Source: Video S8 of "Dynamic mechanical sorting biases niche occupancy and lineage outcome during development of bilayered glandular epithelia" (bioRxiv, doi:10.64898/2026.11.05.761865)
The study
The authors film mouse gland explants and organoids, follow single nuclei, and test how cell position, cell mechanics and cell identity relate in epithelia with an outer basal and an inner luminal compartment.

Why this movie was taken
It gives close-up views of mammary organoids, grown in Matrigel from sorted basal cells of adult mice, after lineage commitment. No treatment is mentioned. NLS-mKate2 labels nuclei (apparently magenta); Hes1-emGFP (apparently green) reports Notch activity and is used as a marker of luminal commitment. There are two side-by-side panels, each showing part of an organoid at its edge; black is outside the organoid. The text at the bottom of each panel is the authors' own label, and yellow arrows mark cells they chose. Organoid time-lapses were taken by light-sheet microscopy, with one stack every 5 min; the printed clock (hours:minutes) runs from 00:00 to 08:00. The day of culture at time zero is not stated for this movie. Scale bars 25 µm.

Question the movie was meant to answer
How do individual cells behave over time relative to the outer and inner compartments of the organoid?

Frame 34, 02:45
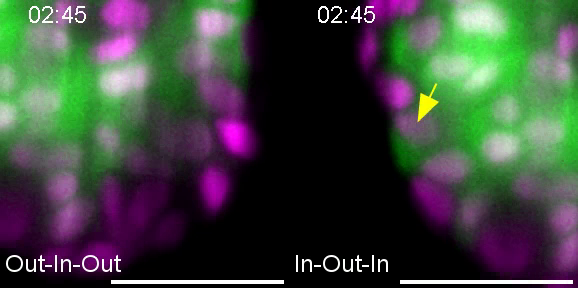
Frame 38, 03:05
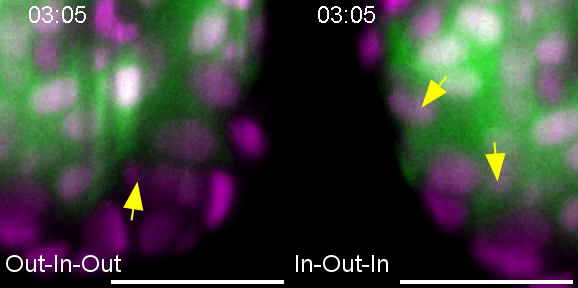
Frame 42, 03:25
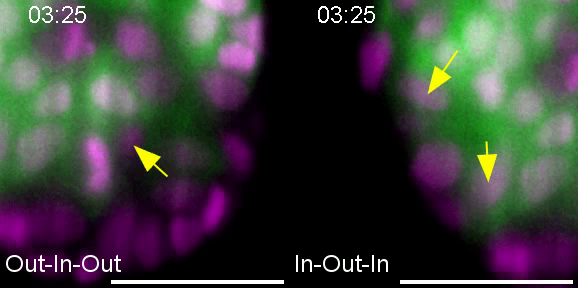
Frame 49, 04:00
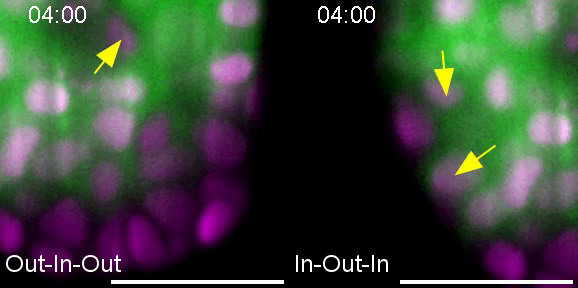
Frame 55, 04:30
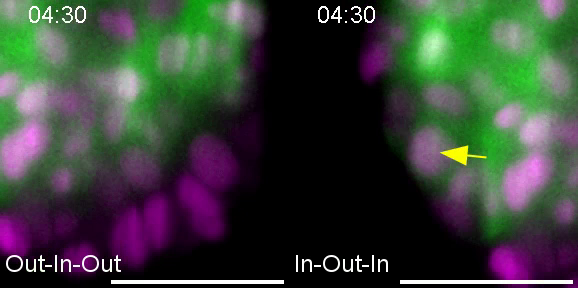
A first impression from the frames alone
The excursions may be nuclei shuttling inside cells that keep a foot in one compartment, not whole cells migrating. Seen: Hes1-emGFP reaches the matrix-facing edge as a crescent without its own visible nucleus, just outside or beside a pale marked nucleus, on two occasions. At 08:00 a reporter-positive wedge still points at the basal row after a Hes1-positive nucleus has moved inward. Several nuclei stretch radially and then round up. Established: in pseudostratified epithelia nuclei travel within cells that keep both attachments, and nuclear position alone does not report cell position. Inference: if a crossing cell keeps a tether to its home side (matrix foot or luminal junction), the tether could pull the nucleus back. That would explain return without a change of identity. Only nuclei and a diffuse reporter are labelled here, so whole-cell migration is not shown and the crescents could belong to neighbours.

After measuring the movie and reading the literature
Whether crossing cells keep a foothold is untested
Beside one of two marked luminal-type nuclei in a filmed mouse mammary organoid, a thin band of luminal-type cell material stayed at the outer edge as the nucleus sat deeper, but one optical section without a membrane label cannot show whose material it is or that anything pulls cells home.

What cannot be tested comes first. A tether that returns cells needs proof that the green material belongs to the crossing cell, contact kept throughout, and failed return after cutting. Ownership and cutting are untestable here, 0 of 3 cells; continuity leans against.

The movie labels nuclei and Hes1-emGFP. In early organoids emGFP fills cell bodies, so it is a rough body label for Hes1-high cells. Hes1-low Out-In-Out cells are dark and say nothing.

Green crescents lie at the rim near 2 of 2 marked In-Out-In cells. In one, the nucleus centre goes from 3.9 to about 6 um from the rim (frames 55-61) and the gap fills with green, 71 against 21 magenta in frame 58, as a narrow band along the edge. The case is not clean: frames 59-60 give 51/42 and 60/38, the nucleus is back at 4.3 um in frame 64, and the band is only a few native pixels wide. In the other cell the crescent sits 4-6.5 um to the side, so a neighbour is as likely. The late wedge (1 of 1) is present but fades near the basal row, parallel to imaging streaks. Green rim without a nucleus is also common around the whole organoid, though scaling prevents a rate.

Direction also tells against the hypothesis. An In-Out-In cell's home is the lumen; both crescents face the matrix. At most, 1 of 2 cells suggests that cytoplasm still touched the matrix while its nucleus was beyond the paper's 5 um line. The authors measured in 3D, so this section cannot correct their counts.

One salivary cell is a better lead. A green stalk links its nucleus to the luminal mass in frames 143-159: 78-82 against flanks of 22-53 at the narrowest row measured. But it is weak or absent in frames 137-140, when the nucleus is already in the basal row, it lies sideways of the nucleus, and outer green is gone by 162-168. A trailing rear or a bulging neighbour fits. Fig 1I already prints a similar finger. S6 is the same organoid and no replicate.

The paper attributes return to adhesion and tension and I found no mention of retained contact; Figs 2-5 and S2-S5 were not opened. Moving basal-cell processes and basal tethers in dividing gut cells are known. What remains is a caution about nuclear tracking and a reanalysis worth doing, without evidence for a tether.

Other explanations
1) A neighbouring Hes1-high cell with its nucleus out of plane: about 0.4 for event 2, 0.5 for event 1. For: single plane, sideways position of event 1, separate rim peak in f58. Against: event 2 curves around the marked nucleus. Not excluded.
2) Light-sheet haze or stripes: about 0.1 as sole cause of event 2 (narrow band along the curved edge), about 0.3 as contributor to the wedge.
3) Whole-cell migration with a trailing rear and no lasting tether: about 0.5 for the excursions. For: explains a crescent left behind and the S7 stalk; S7's outer green disappears as the nucleus rejoins the lumen by f162-168. Against: nothing measured excludes it.
4) Mechanical sorting, as the authors propose: compatible with 1-3. Not tested here.
5) Division-linked nuclear movement: not tested here; the authors argue division alone is insufficient because YAP-active organoids proliferate but rarely exchange.
Rivals 3 and 4 concern the excursions, 1 and 2 the crescents, so the figures do not add to one.

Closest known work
Nearest opened: PMC4754344, basal cells of pseudostratified epithelia extend and retract a process toward the lumen, 5 um mean amplitude, one example period 135 min; basal cells with projections are also shown in prostate and trachea. Same: a cell spans layers and changes over tens of minutes. Differs: labelled cell bodies, the process moves, basal not luminal cells, no sorting. PMC5702049 (opened): mitotic cells in gut organoids keep a basal process and the tethered daughter returns to the mother's position. Same: tether and return. Differs: single-layered, division-linked. Only seen as search results: PMC8570695, PMC7217937. Left as new, if ever shown: retained contact during basal-luminal exchange of committed cells in bilayered glands. Ten searches found none; that is not exhaustive.

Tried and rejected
Ridge test requiring rim green above interior green: no sizeable event; it also missed the visible crescents, so it is uninformative. Whole-contour S6 kymograph: 40% of rim samples green-dominant by >20, largely in low-magenta sectors, with different display scaling; unusable as a rate, but it means green at the rim without a nucleus is not rare or special to marked cells. Stripe index: magenta was usually as anisotropic as green, so stripes rest on eye only. S7 stalk: weak or absent in f137 (17 at y=68, flanks 1/14) and f140 (31, flanks 9/12); contrast falls to 78 versus 45/53 in f159; it sits up to about 13 px sideways of the nucleus; frames repeat (143 and 145 are nearly the same), so few independent time points. Nuclear seeds were placed by hand from the authors' arrows.

